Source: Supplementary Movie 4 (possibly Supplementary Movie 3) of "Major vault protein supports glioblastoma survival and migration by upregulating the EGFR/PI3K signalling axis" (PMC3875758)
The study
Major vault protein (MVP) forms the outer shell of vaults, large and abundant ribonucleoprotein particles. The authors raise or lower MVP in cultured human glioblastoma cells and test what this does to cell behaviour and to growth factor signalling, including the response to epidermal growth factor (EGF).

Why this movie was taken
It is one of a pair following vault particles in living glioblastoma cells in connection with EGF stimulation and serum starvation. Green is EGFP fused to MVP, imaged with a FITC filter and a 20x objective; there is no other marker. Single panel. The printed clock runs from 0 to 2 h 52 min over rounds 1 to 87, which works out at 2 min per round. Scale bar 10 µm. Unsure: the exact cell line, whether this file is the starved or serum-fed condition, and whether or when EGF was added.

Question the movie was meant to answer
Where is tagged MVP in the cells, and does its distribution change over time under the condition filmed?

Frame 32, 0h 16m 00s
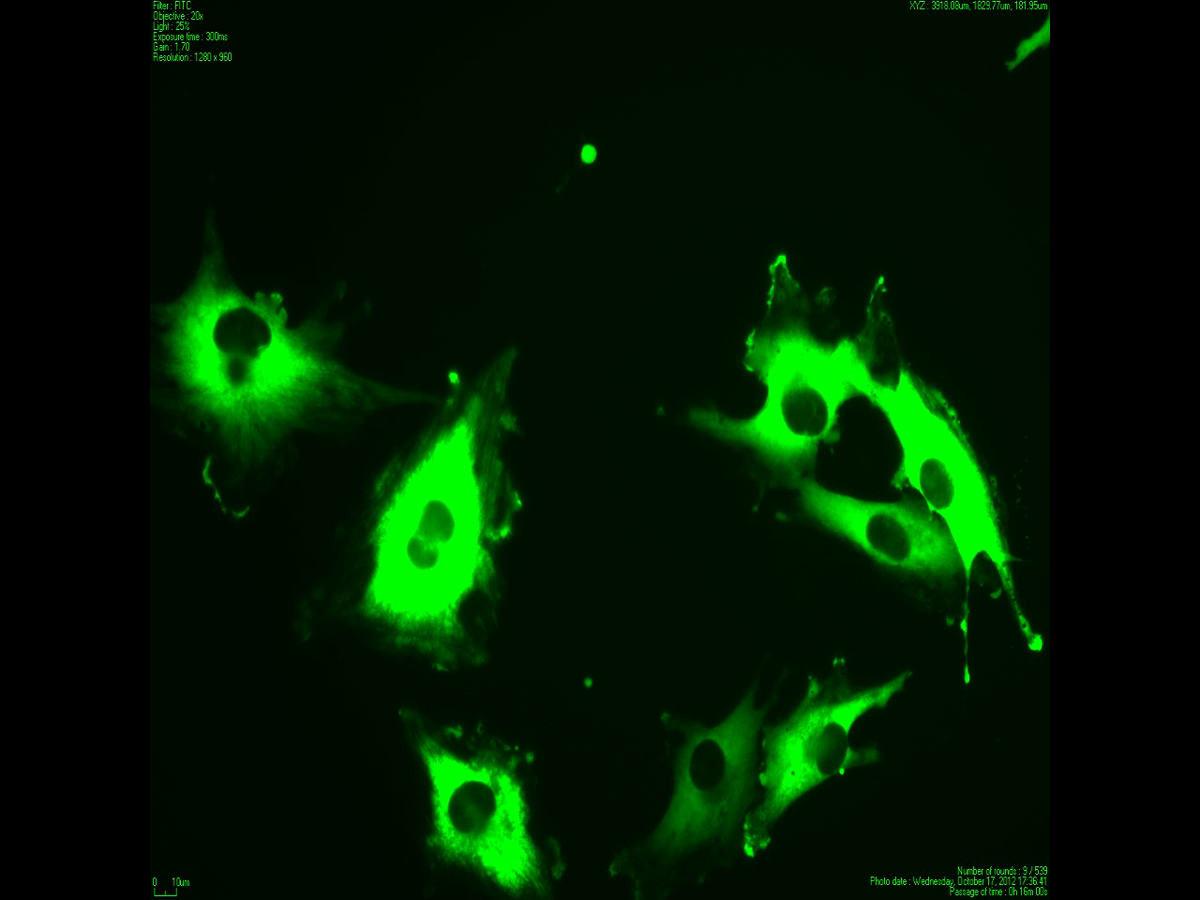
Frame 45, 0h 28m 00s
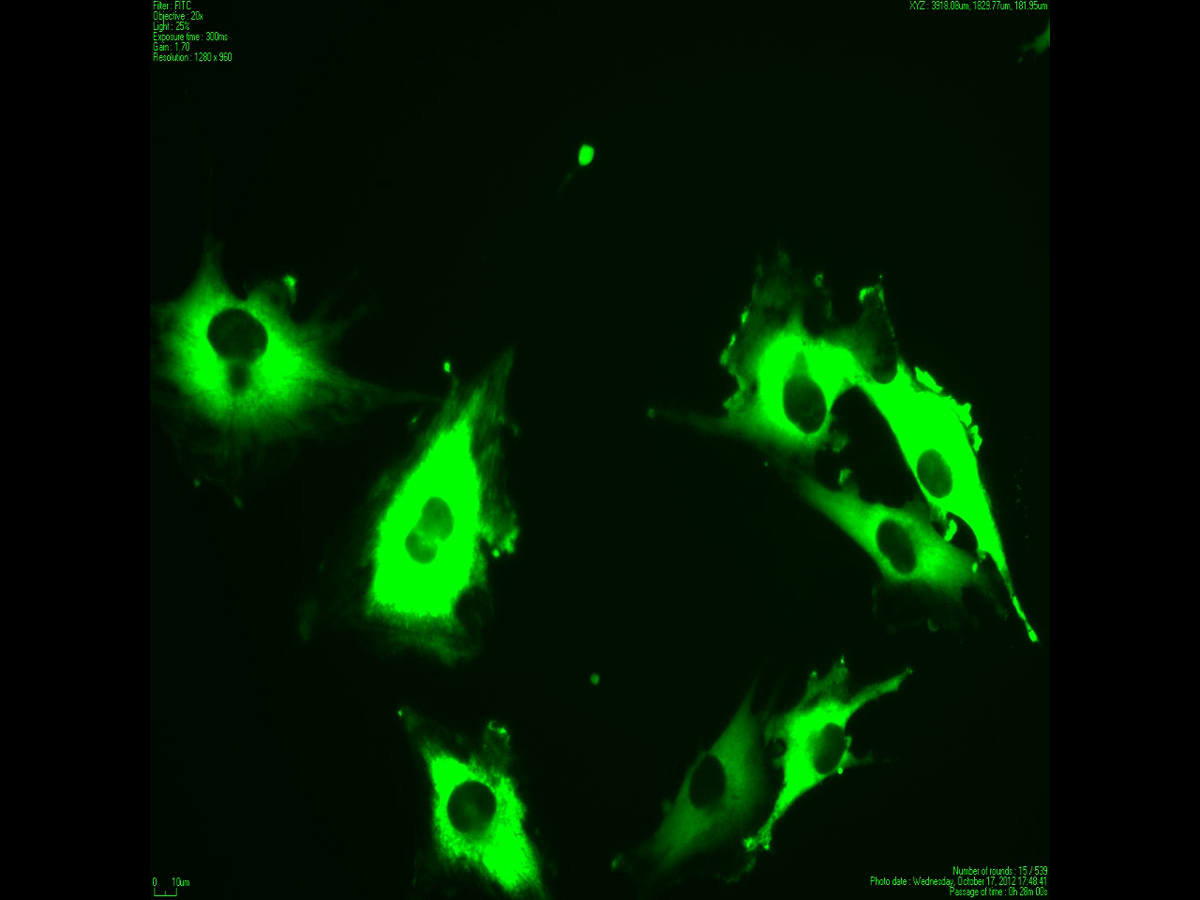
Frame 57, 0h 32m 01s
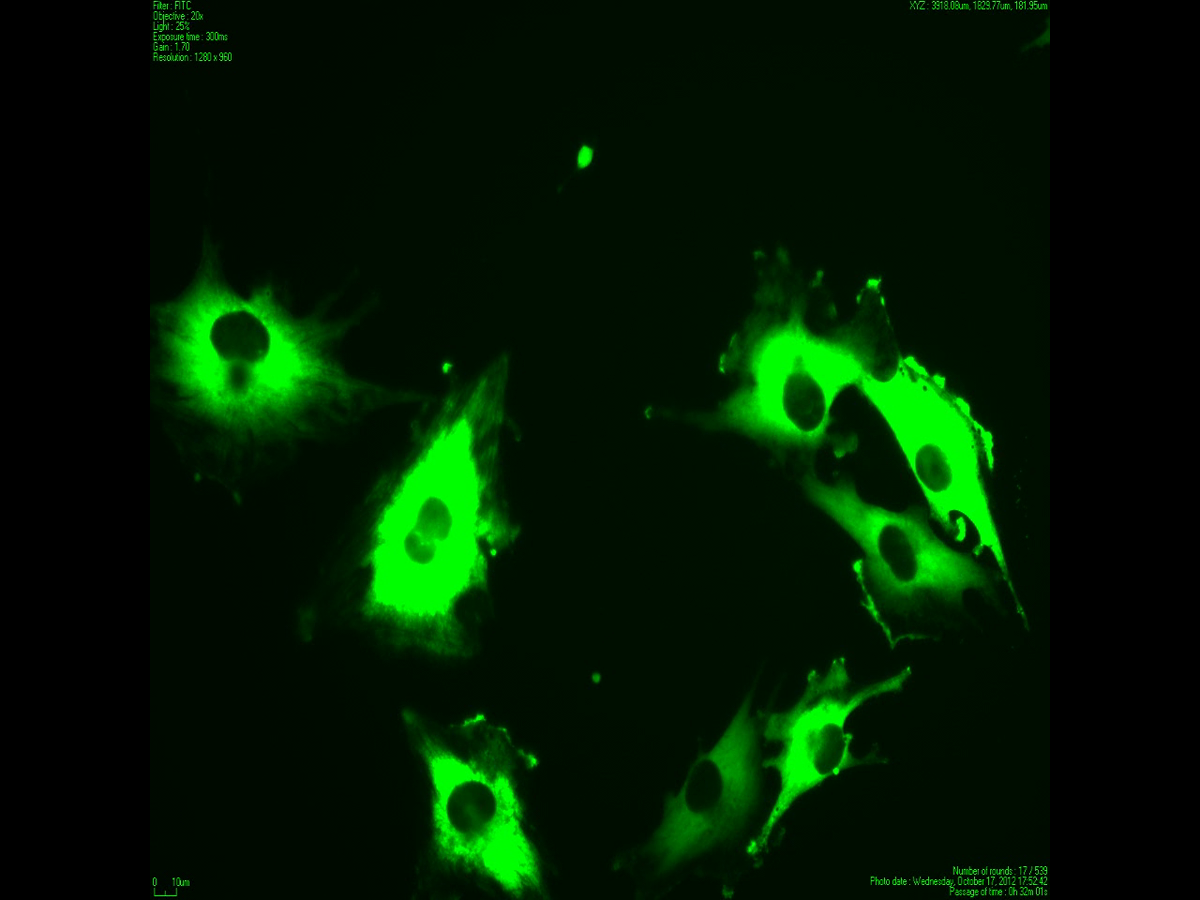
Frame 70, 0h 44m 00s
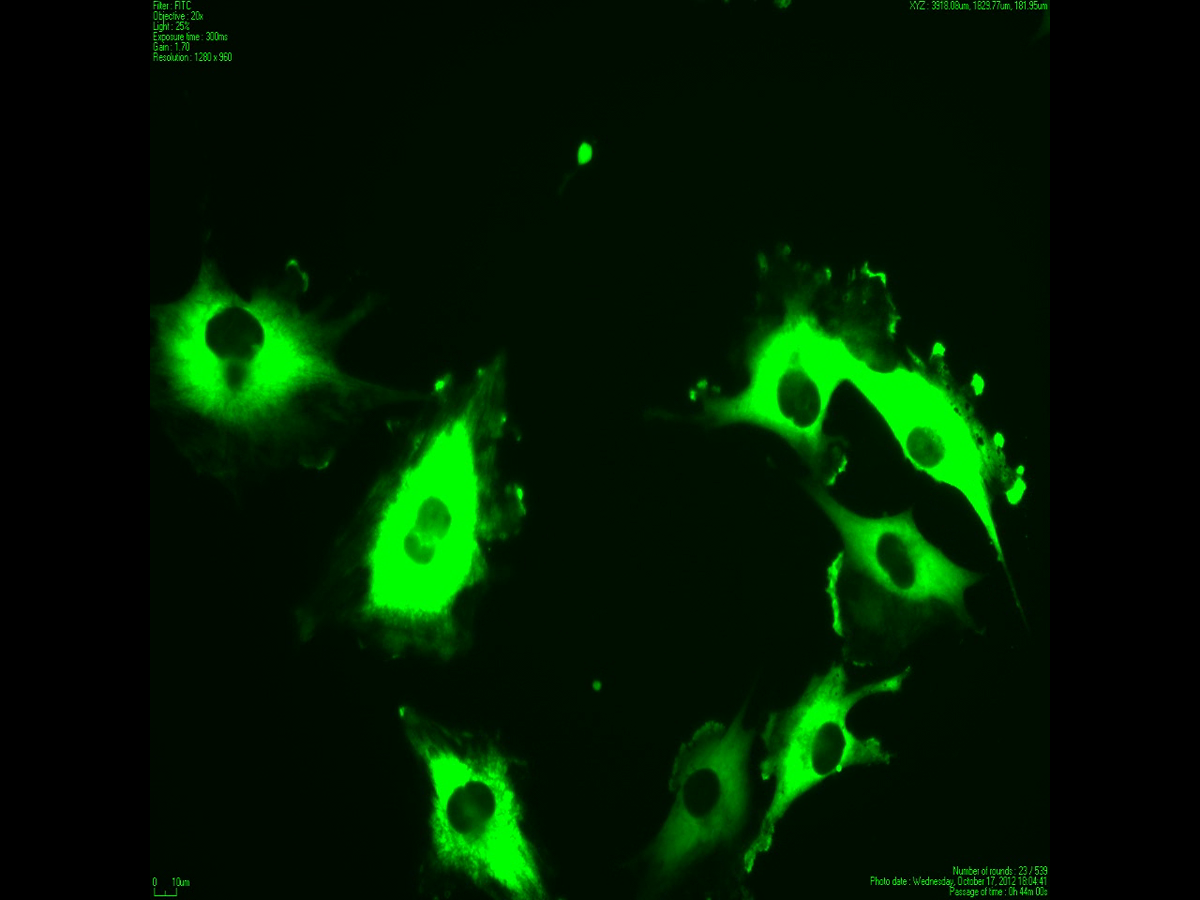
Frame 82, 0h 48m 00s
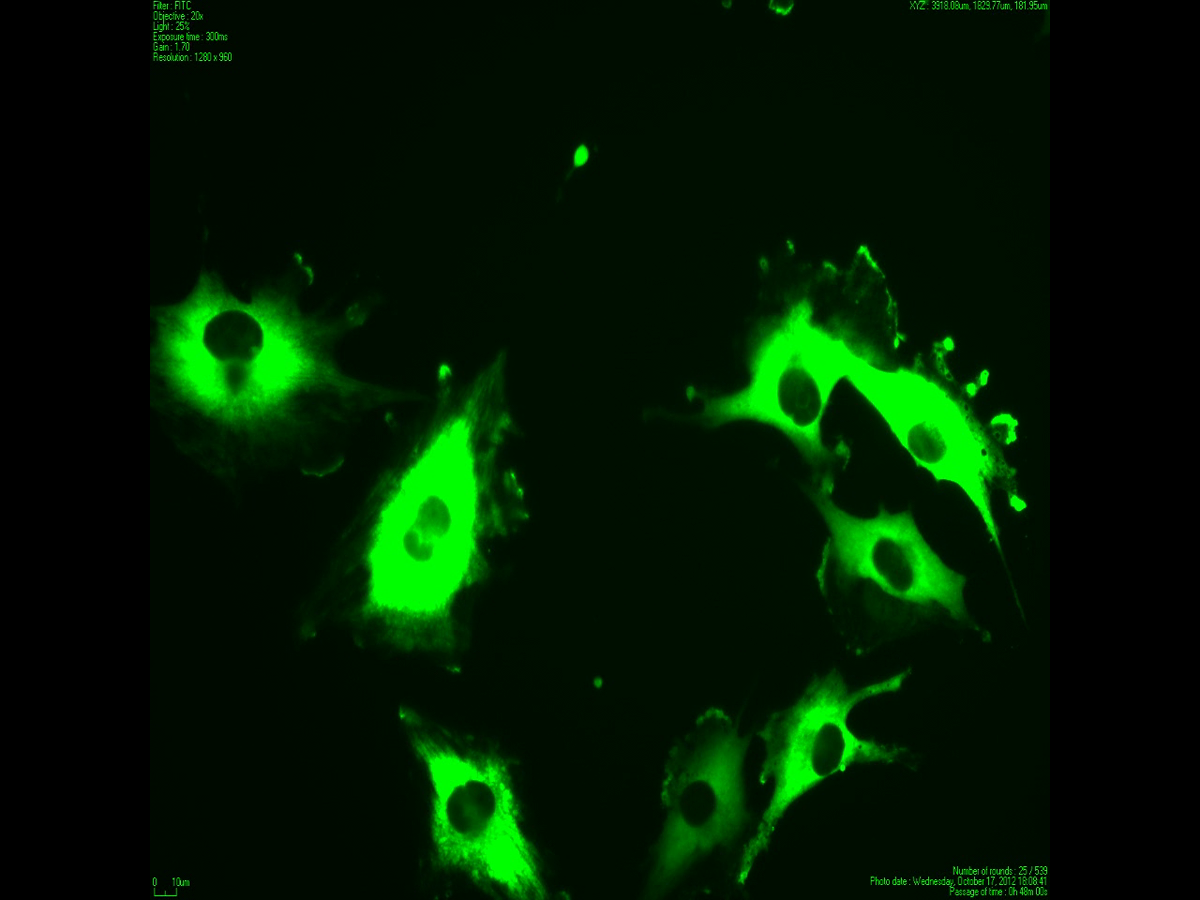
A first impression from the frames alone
In a low-expressing cell, the lamellar rim looks brighter in MVP than the cell's own thick perinuclear cytoplasm. Frames: at frame 47 the margin is faint. By frame 54 a continuous rim appears, and through frame 70 it looks near saturation, while the lamella just behind it is almost dark and the body around the nucleus is only mid-level and unsaturated. Inference: the notes explain bright edges by folded, thicker cytoplasm, but a thin ruffle would normally give less widefield signal than the thickest part of the same cell. This cell therefore offers the best evidence in the movie for true edge enrichment of tagged MVP, or of vaults concentrating where actin assembles or growth factor receptors are active. Alternatives are a tall ruffle seen edge-on, or a rim that belongs to a brighter neighbour lying under this cell.

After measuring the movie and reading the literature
A ruffle about as bright as the cell
The thin folded edge of one glioblastoma cell briefly shone, in places, about as brightly with tagged major vault protein as the cell's centre, but without a second marker this could be folded cytoplasm rather than real gathering of vaults, and the paper already reports vaults at ruffling edges.

A moving cell throws up thin folds, or ruffles, at its edge. Does the bright rim on one dim glioblastoma cell show tagged major vault protein gathering there, or just folded cytoplasm? The test that would decide, a ratio to a free cytoplasmic marker, cannot be run: there is one colour, no depth series and no raw data.

What is seen is one rim, on one cell, in four images. The movie holds a new image only every 4 minutes. In the image at frame 45 the lamella has almost no bright edge. At frame 52 a rim has formed; it persists as the lamella advances, weakens by frame 77 and is gone by 83. It is this cell's own edge, not a neighbour's.

The claim that it outshines the cell's own thick cytoplasm is mostly not borne out. On matched rays the rim/perinuclear ratio is 0.66, 0.64, 1.17 and 1.01, so above 1 in 2 of 4 images, and never above the brightest tenth of the perinuclear ring as a median. A second method agrees: the rim's median lies around the body's median and well below its 90th percentile. The body is also not unsaturated; its brightest patches, like the rim's, reach the display ceiling.

Counting widely goes the same way. By median, 1 of 1150 bright edge objects in this movie and 0 of 440 in its partner exceed their body's 90th percentile; the counts are rough because some objects are not ruffles. In the partner movie, hardly saturated, one cell raises a similar rim at 0.95, 0.66 and 0.83 of its perinuclear level, though its brightest spots do exceed the brighter cytoplasm. Another dim cell's rims reach only 0.2-0.3. The other two movies show no MVP signal.

Widefield light adds up through depth. The rim is 7-16 times brighter than the lamella behind it; a fold a few micrometres tall would do, if the lamella is a few tenths of a micrometre thick, which I assume. Enrichment remains possible: the paper's stained cells show MVP puncta in actin-rich ruffles after EGF, and large RNA-protein particles are otherwise partly excluded from dense actin (PMC9390997). That same exclusion could darken the lamella and exaggerate the contrast.

The paper already states that EGF drives vaults to ruffling edges, citing these movies and Fig. S6B. My verdict: a real ruffle, already reported in kind; thickness is the likelier cause (about 70%), and enrichment is neither shown nor excluded.

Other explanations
1. True concentration of EGFP-MVP/vaults in actin-rich ruffles (about 25%). For: Fig. S6B; the local maxima above; by analogy with large RNPs partly excluded from actin cortex and thin periphery (PMC9390997), passive filling of an actin-dense rim to body-like levels would be unexpected. Against: 0 of 440 and 1 of 1150 edge objects exceed their body's 90th percentile by median; another dim cell's rims are 0.2-0.3 of the body. The same exclusion could darken the lamella and exaggerate contrast. Test needed: ratio to free mCherry; not possible here.
2. Rim belongs to a brighter neighbour under the cell (about 2%). Against: continuous with this cell's lamella in log images.
3. Display, compression or focus artefact as the whole cause (about 3%). Clipping and unknown gamma make peak ranking undecidable; but the rim persists over four separate images and a similar one occurs in the less saturated movie. Focus favouring the rim was not tested.
4. Coupling to growth factor receptors: not testable; no receptor channel, EGF timing unknown.

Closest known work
Nearest: PMC3875758 (the source; passages and figures opened): same phenomenon, MVP at ruffling edges after EGF. What is left as new is only a rim-to-body number, and that number does not establish enrichment. PMC9390997 (passages opened): large RNPs depleted from actin cortex and thin periphery while the EGFP/mCherry ratio is constant; not vaults, predicts exclusion, and has the ratio control missing here. PMC3216873 (passages opened): review; MVP in EGF/SHP-2/Erk and Src signalling and lipid-raft uptake; no ruffle imaging in passages returned. PMC550661 (passages opened): sea urchin vaults; nothing on ruffles in passages returned. PMC8042924 and PMC8355319 (abstracts only, not opened): light-sheet imaging of ruffles; no MVP in the abstracts.

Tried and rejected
Row-maximum rim measure was biased upward by picking maxima; replaced by matched rays. Summed signal in the lamella region rose 29,000 to 238,000 and fell to 78,000, but includes body halo and clipped pixels, so cannot separate thickness from concentration. Tracking of the dim bottom cell of the main movie jumped off the nucleus; not used. Added after review: object segmentation over all cells. It does find the reported rim in images 52-70 (positive control), but also picks up perinuclear arcs and processes, treats many clipped bodies (only 89 of 1150 objects in the main movie have an unclipped body) and detected only 36 of the paired movie's images, so its counts are rough; they went against the 'brighter than the body' claim. Neighbour overlap rejected.

